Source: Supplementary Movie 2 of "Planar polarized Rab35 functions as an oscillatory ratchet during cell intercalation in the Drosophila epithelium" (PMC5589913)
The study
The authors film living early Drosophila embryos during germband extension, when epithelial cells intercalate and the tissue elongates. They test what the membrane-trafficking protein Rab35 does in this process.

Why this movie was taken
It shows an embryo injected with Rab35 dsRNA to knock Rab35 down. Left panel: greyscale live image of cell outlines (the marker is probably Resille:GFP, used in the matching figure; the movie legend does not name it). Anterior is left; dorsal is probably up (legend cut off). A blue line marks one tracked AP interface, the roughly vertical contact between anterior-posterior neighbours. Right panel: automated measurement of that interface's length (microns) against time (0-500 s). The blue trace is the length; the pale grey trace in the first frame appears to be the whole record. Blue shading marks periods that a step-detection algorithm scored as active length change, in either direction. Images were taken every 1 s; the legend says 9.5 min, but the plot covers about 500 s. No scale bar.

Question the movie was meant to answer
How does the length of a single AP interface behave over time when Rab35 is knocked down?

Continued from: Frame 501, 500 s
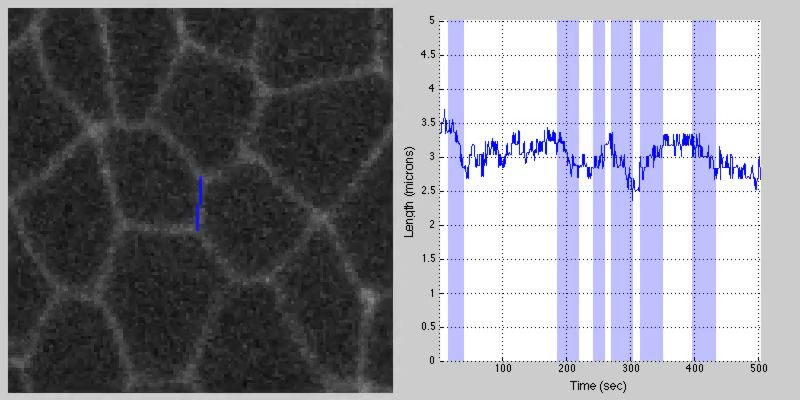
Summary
During germband extension, neighbours shrink AP interfaces under planar-polarised actomyosin tension. In other work, Rab35 acts at tubular membrane invaginations that direct rapid endocytosis (PMC10445802) and is thought to ratchet each pulse.

Here, in a Rab35-knockdown embryo, one AP interface starts at about 3.4-3.5 µm and contracts four times without disappearing. It shortens to about 2.85 µm by 35-45 s, rebounds for a few seconds, settles near 2.9-3.0 µm, then drifts back to 3.2-3.4 µm by 165-190 s. A second contraction reaches about 2.85 µm by 204 s and holds for 35-45 s, but is lost by 266-270 s. The third and deepest reaches about 2.5-2.6 µm at 300-311 s and is reversed by about 350 s. The fourth starts near 400 s, and its shortening persists about 70 s to the end, at about 2.7-2.8 µm. The two vertices never meet and the same cells remain neighbours. Meanwhile, two nearby contacts along the body axis grow. Contractile force probably persists while retention at this contact is unreliable, but neither myosin nor endocytosis is visible.

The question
With Rab35 knocked down, this interface shortens and re-lengthens repeatedly, with little lasting progress until the end. The first gain is mostly lost over about two minutes; the second and third are lost faster, within about 30-40 s once re-lengthening begins. The algorithm scores two re-lengthenings as active, at about 240-260 and 315-350 s, so reversal is not just jitter. The full trace at 500 s is the best evidence. The fourth gain persists, leaving about 0.6-0.7 µm net shortening, so retention is not abolished. The movie clearly answers how this interface behaves. It only partly answers what knockdown does, because it shows one interface without a control. In control embryos, contracting contacts are on average stabilised while cell area re-expands (PMC6037471), so full reversals are unlike that average, but one contact cannot establish the difference.

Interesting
1. Neighbouring contacts that do keep growing. The contact ventral to the posterior cell lengthens from about 1.0 to 2.0 µm, and the crowded vertex anterior and dorsal to the tracked contact opens into a new contact of about 1 µm, both along the body axis. Cells can therefore remodel here, though slowly: new contacts in control embryos grew at roughly 0.5-0.8 µm/min (PMC4775222). Confidence is moderate for the first, lower for the second, whose vertices are blurred. Comparing reversal of shrinking and growing contacts in control and knockdown embryos would test whether Rab35 loss affects only shrinkage.

2. The posterior four-way junction. Four outlines meet at a vertex posterior to the tracked contact throughout, with at most a slight stretch along the body axis near the end. In one study, sham-treated control four-cell vertices all resolved (PMC4775222), so this one may be stalled. Confidence is low to moderate, as a very short edge could be unresolved. High-resolution imaging of four-way vertex lifetimes in control and knockdown embryos would test this.

3. Unequal vertex movement. The dorsal vertex makes most of the contractions, whereas both vertices share the re-lengthening at 311-350 s. Independent vertex sliding is normal in control embryos (PMC6037471), so this need not reflect Rab35 loss. Confidence is low: the outline joining the dorsal vertex from the posterior side is faint from about 200 to 310 s. Myosin imaging and drift-corrected tracking would help.

4. Pulse timing and variable holding. The four contractions bottom near 40, 205, 305 and 430 s, about 100-165 s apart, close to the roughly 130 s cycle of apical area in control germband cells (PMC4775222). The pulse generator may therefore be intact while holding varies: 35-45 s for the second gain, about 70 s for the fourth. Four pulses are too few to be sure. Imaging myosin and Rab35 together, plus acute myosin inhibition during a hold, could separate tension from membrane uptake.

